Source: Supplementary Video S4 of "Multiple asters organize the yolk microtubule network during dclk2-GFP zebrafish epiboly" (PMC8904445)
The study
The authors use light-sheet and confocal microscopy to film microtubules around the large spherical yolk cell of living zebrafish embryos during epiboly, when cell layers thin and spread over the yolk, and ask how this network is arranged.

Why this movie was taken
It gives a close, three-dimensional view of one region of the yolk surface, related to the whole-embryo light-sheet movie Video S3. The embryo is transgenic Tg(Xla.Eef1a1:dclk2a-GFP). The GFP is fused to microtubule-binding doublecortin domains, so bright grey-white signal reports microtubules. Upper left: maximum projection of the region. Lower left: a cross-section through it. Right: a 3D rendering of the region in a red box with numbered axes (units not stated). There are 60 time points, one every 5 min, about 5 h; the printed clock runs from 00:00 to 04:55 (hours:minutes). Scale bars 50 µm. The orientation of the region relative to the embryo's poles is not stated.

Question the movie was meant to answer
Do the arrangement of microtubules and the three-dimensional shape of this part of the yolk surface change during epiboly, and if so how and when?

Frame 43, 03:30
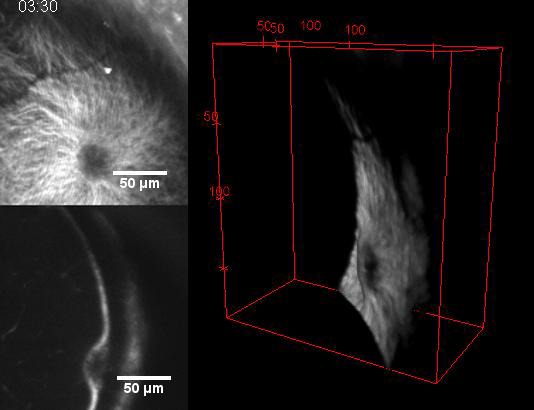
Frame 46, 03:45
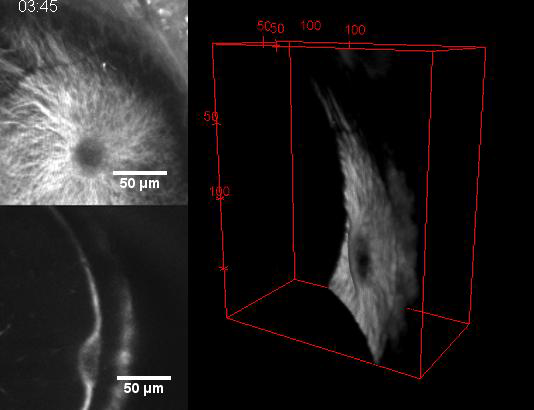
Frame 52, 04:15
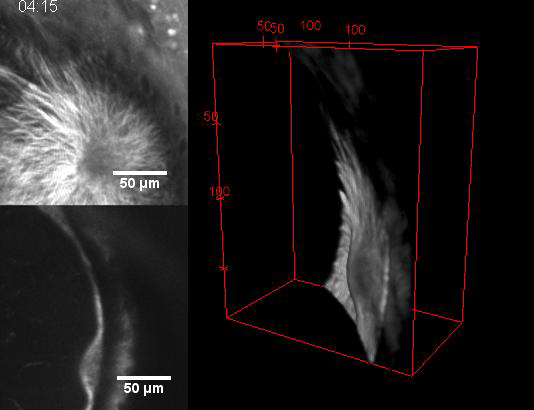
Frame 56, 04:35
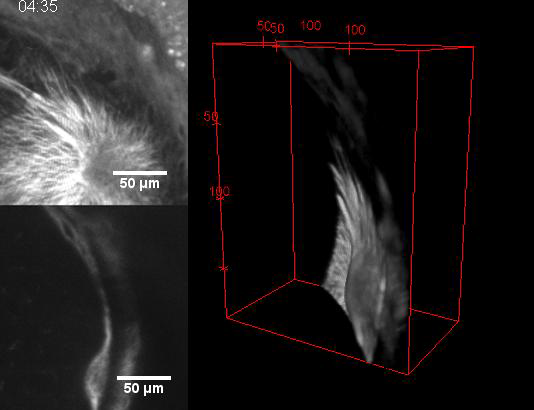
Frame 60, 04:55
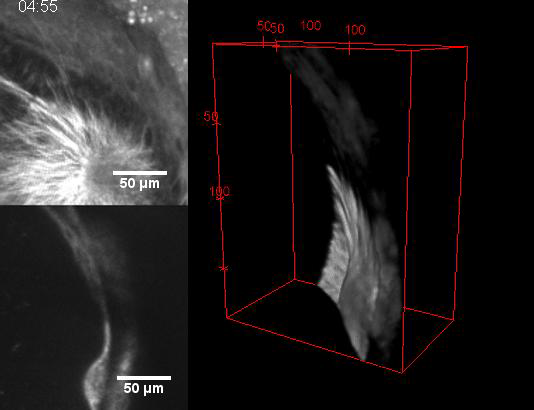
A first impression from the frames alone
Several changes cluster in about 03:45-04:15, suggesting a common switch. Within about half an hour the pocket begins to brighten, the seam loses its crisp gap, long bundles reach past the array's edge, and dark ovals appear in the advancing band. Earlier the pocket and seam were stable for more than an hour. Inference: one mechanical or cell-cycle-independent regulatory change, such as rising cortical tension near the yolk syncytial layer, could drive all of them rather than four unrelated events.

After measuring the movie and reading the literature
Microtubule star rearranges as the blastoderm edge arrives
As the spreading cell sheet nears it, one star-shaped microtubule array on the fish yolk shifts back, loses its border, fills its central pit and extends long bundles within about an hour, much as the source paper already describes for such arrays; what drives this was not tested.

Two tests this finding needs could not be done: change points in several registered embryos, and a perturbation of tension. The cause is therefore untested, and the full cluster is measured in one aster of one embryo.

The changes themselves are real. The dark pocket brightens relative to its surroundings from 0.39 to 0.60 between frames 46 and 58 while the surrounding array stays constant. The cross-section agrees in trend, although its plane jumps at frame 47. The seam fades first at the end facing the blastoderm and is gone by 47. Long bundles cross it at 47-49, by eye. Dark ovals are faintly visible at about 41-46 and clear later, by eye. The reader missed a reversal: the focus, drifting vegetally, moves back about 9 µm between frames 43 and 47, partly through whole-embryo motion.

The stated window is late. All 5 usable change points fall before frame 46, from 38.75 to 44.0, yet 4 of their 5 intervals overlap near frame 43. A common onset near 03:30 is therefore not excluded. The coherence measure gave no reliable change point.

Other movies ask whether one cause acts everywhere at once or travels with the front. In S7, 4 of 4 foci followed by eye in one embryo change in order of front arrival, spread over about 200 min. In S6, 2 of 3 cores distort first, those nearest the margin. Against this, 2 of 2 asters followed in S3 change at nearly the same time, as the authors report within a ring. Pocket filling was not shown to repeat in S6 or S7. I read this as a local response to the arriving front, about 70% likely. A single nearby cause fits; an embryo-wide switch fits S7 poorly.

The source paper already says that when the blastoderm approaches, asters move animalward, bundles thicken and align, and asters are reabsorbed ring after ring, triggered by proximity. Fig. 3 and Supplementary Fig. S6 show it. Supplementary Fig. S5, which shows this aster, stops at 3 h. What remains is the timing of seam loss, retraction and pocket filling in one aster, a small addition.

The asters were found only in transgenic, overexpressing or Taxol-treated embryos, so no claim is made about wild type.

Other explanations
1. Embryo-wide regulatory or tension switch (about 12%).
- For: 2 of 2 asters in S3 change together; a bright spot and a lower bundle appear at S3 frames 97 and 102-103; overlapping onsets in S4.
- Against: 4 foci of one S7 embryo change over about 200 min.
- Test needed: perturbing tension. Cannot be run here.

2. Display, focus or tilt artefact for the whole cluster (about 8%), with a partial contribution likely.
- For: the cross-section plane jumps at 47; all S3 regions lose 1-2 px/frame of vegetal drift near S3 92-95, so part of the reversal is whole-embryo motion. Tilt was not corrected.
- Against: flat ring brightness; at S3 93-94 the right aster moves back (-1.4, -2.2 px) while the left body does not (+0.6, 0.0). The left focus itself moves slightly back (-0.1, -1.0).

3. Unrelated events coinciding by chance (about 10%).
- For: the right seam end is earlier; bundle and oval times are by eye only.
- Against: rearrangement accompanies margin arrival in S6 and S7.

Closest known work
Nearest: PMC8904445 (opened, source). Same asters, movies and rearrangement, with the front named as trigger. Left as new: only the timing, in one aster, of seam loss, retraction and pocket filling.

PMC12912265 (opened, passages): animalward actomyosin flow and contractile yolk band, a possible source of pull; no microtubule defects detected in its mutants, no asters in the passages read.

PMC12132318 (opened, passages): yolk microtubule bundling and bare areas in dachsous mutants; no asters or arrival timing in the passages read.

PMC8585776 (not opened, abstract opening): membrane removal and tension asymmetry in epiboly.

PMC10284390 (not opened): asters in zebrafish oocytes, a different stage.

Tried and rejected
- Automatic cross-section pocket depth: tracker jumped (2-66 px), discarded; replaced by sampling at the focus row, whose row centres I smoothed by hand from the tracking.
- Fixed-ROI core minimum in S3: rises 42 to 61 over S3 92-97, then falls to 25; I suspect the box then catches a dark gap, so it is not used.
- S6 core elongation: intensity falls and recovers, cores drift out late; S6 timing is by eye.
- First S4-to-S3 match returned nothing. Repeat: S4 45 = S3 94-95, S4 55 = S3 105 (0.94-0.95); S4 30 matched poorly (0.81, S3 57).
- S7 scale-bar detection failed, so no S7 distances. The roughly 100 µm front distance at S4 44-52 is an eyeballed estimate, not used as evidence.
- My earlier statement that onsets scatter was too strong; 4 of 5 intervals overlap.

